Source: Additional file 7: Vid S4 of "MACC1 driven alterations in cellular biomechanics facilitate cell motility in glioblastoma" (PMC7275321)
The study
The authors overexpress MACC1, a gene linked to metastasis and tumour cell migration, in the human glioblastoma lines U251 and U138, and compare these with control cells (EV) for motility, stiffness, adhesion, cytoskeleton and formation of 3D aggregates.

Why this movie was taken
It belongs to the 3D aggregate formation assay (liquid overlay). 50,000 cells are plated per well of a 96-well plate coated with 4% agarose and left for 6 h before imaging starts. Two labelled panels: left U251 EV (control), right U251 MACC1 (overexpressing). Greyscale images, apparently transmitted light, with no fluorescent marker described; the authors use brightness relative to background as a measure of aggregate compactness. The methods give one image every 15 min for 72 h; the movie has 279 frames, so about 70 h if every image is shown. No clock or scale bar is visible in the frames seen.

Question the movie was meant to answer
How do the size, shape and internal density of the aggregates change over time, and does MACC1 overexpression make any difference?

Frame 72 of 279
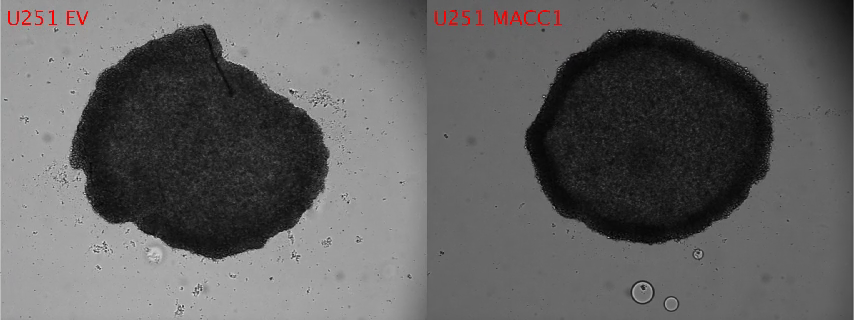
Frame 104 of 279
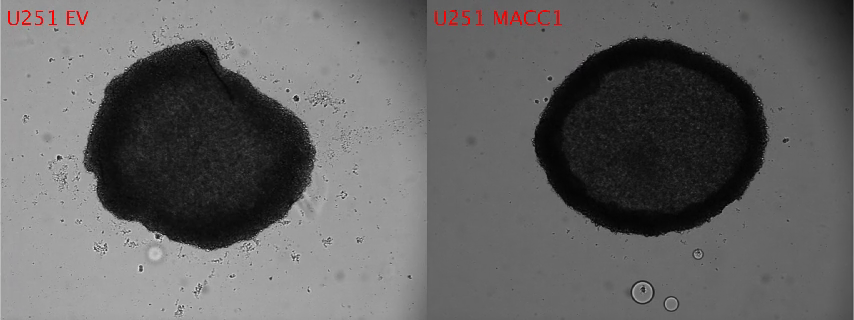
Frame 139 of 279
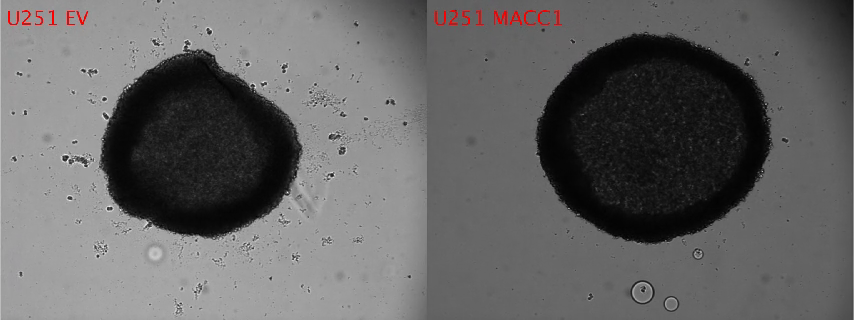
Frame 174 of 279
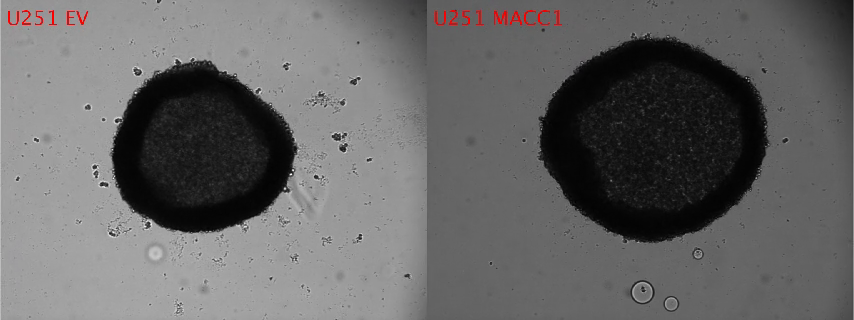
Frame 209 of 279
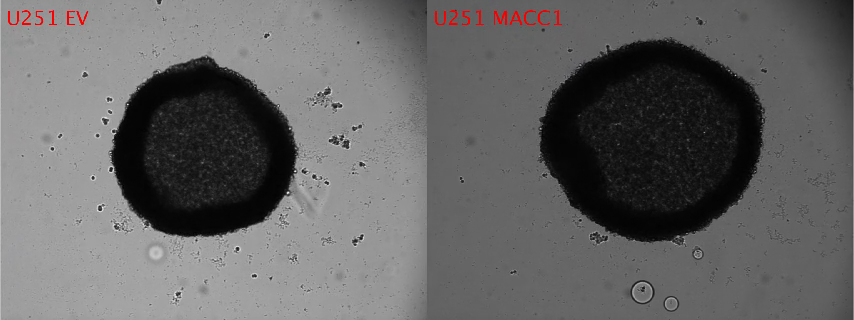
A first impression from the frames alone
Same ordered programme in both wells: ring closes, shrinkage stalls, outline expands, centre coarsens, with MACC1 many hours ahead. Seen: MACC1 cells close the dark ring by about frame 72, almost stop shrinking by about 104, then lengthen mainly along the short axis as the central grain becomes coarse and speckled (about 128-143). Control cells close their ring by about 112-128, stall near 174, then lengthen along one axis and coarsen (about 191-215). The delay from closed ring to coarse centre looks broadly similar in the two wells. A shared medium or temperature event would hit both wells together if they were imaged in parallel. Fixed bubbles and marks beside the aggregates keep their size, so magnification drift is unlikely. Inference: ring closure may start a clock, for instance a jammed hoop that resists further shrinkage, followed by tension loss, cell rounding or fluid-like rounding of the outline. MACC1 may shift when this starts rather than what happens.

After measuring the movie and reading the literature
Tumour-cell discs stop shrinking as centres freeze
In 3 of 3 filmed wells of U251 brain-tumour cells the flat clump forms a dark rim, stops shrinking and widens slightly while the pattern in its thin centre turns coarse and almost stops changing, but the cause is untested and these few wells cannot show that the MACC1 gene sets the timing.

What could not be tested comes first: no death dye, myosin inhibitor, nuclear label or set of replicate wells is available, so neither cause nor a MACC1 effect can be established here.

Flat discs of U251 cells do not simply shrink into a plateau. In 3 of 3 filmed aggregates the rim closes into a dark ring, shrinkage stops, and the thin centre then reaches half its gain in coarse contrast: frames 70, 103, 136 for MACC1; 109, 178, 202 for control; 76, 103, 133 for the 'typical U251' movie. The outline grows again by 6.6, 7.7 and 1.4%, much the same at four outline thresholds.

Some of the first description does not hold. Growth and coarsening overlap: half-coarsening comes before the rebound peak in 2 of 3. Growth favours the short axis in 2 of 3, and the long axis in the third. The bright centre itself barely expands, so most added area is rim. Grain width did not confirm larger grains; contrast did.

I also measured how long the central pattern persists over four hours. It ends above 0.8 in 3 of 3. A dip around the stall, as if cells briefly rearranged more, appears in 2 of 3; the control lacks it, and its persistence was already rising earlier. At the same encoded frames one centre is static and the other still changing, so compression alone is an unlikely cause. Focus was verified only in the MACC1 panel, by a fixed bubble. Whether central cells are jammed, rounded or dead is untested.

A clock started by ring closure is not supported: closure to half-coarsening takes 66, 93 and 57 frames, whereas area minimum to half-coarsening takes 33, 24 and 30. Three wells make this a lead, and part of it may follow simply because a disc that stops contracting keeps its pattern.

MACC1 timing rests on one well of each kind. The third well, genotype unstated, runs at MACC1 pace. Control rims appear anywhere from before 12 h to 37 h in Fig 2C, and this control disc carries a fold. Spread between wells is the simpler account.

The paper reports rim and plateau and plots means, which would hide unsynchronised rebounds. By eye its U138 movies darken throughout. Boundary-first contraction is known in actomyosin sheets and jamming in glioblastoma studies. What is left as new is small: contrast and persistence rising together after each disc's area minimum. A decisive test would align all 74 U251 wells to that minimum, with a death dye and nuclear label.

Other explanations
1. MACC1 advances the programme (about 20%). For: EV lags MACC1 by 39, 75 and 66 frames; mean area curves hint at earlier MACC1 flattening (Fig 2B). Against: one well each; S3, of unstated genotype, runs at MACC1 pace; Fig 2C shows EV rims appearing over a wide span (about 45% at 12 h, all by 37 h); this EV disc has a fold and a notch. Not tested.

2. Ring closure starts a fixed clock (about 8%). Against: delays differ (closure to minimum 27-69, to half-coarsening 57-93). With radial-dip criteria of 0.7 or 0.6 the EV delay to minimum stays longest: 69, 117, 57 or 42, 78, 39 (MACC1, EV, S3). Three wells cannot exclude a variable delay.

3. Central death, or swelling of rounding cells, drives coarsening (about 30%, inside the best explanation). For: bright speckle, static pattern, late debris; necrotic bursting reported for U138. Against: no marker; the bright centre itself barely expands, so the rebound is mostly rim growth.

4. Plate-wide event (about 3%). Against: wells change at different frames.

5. Segmentation, focus or codec (about 4%). Against: same rebound at four thresholds; at the same encoded frames EV and MACC1 differ in persistence. Open: focus was checked only in the MACC1 panel.

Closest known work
Nearest opened: PMC7275321 (source): same wells, rim and plateau. Left as new: the small rebound, the rise in central contrast and persistence, and their timing after the area minimum, in 3 of 3 aggregates.

PMC9818602 (opened by keyword): motile versus jammed glioblastoma (LN229, U138) and spheroid equilibrium areas; differs in using monolayers for jamming and no U251.

PMC6018151 (opened by keyword): cell-free actomyosin sheets contract from the boundary with density rising first at the periphery; ends homogeneous, edge velocity decays to zero.

PMC7787963 (opened by keyword): fibroblast aggregation and compaction, delayed without PKN2.

PMC6266784 (opened by keyword): U251 spheroids under cold plasma; detached dead cells may add to total area; treatment-induced.

PMC6023212 (opened by keyword): area and axes of microspheroids over 16 h.

PMC6308197 (opened, my words gave no match): rod microtissue shrinkage.

Abstract openings only: PMC7370299, PMC7455028, PMC8564056, PMC3203941.

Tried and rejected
First full-rate analysis gave no output; replaced. Grain width by autocorrelation did not independently confirm larger grain, so 'coarse' here means more contrast in a coarse band. One script crashed and was rerun. One-frame persistence sits near 0.99, probably codec-inflated, and was not used; whole-pixel shifts were too coarse. Background boxes in the EV panel were unsuitable for tracking. EV areas before about f10 are invalid because the disc leaves the field. Rearrangement burst (2 of 3) and short-axis growth (2 of 3) were dropped as general claims.

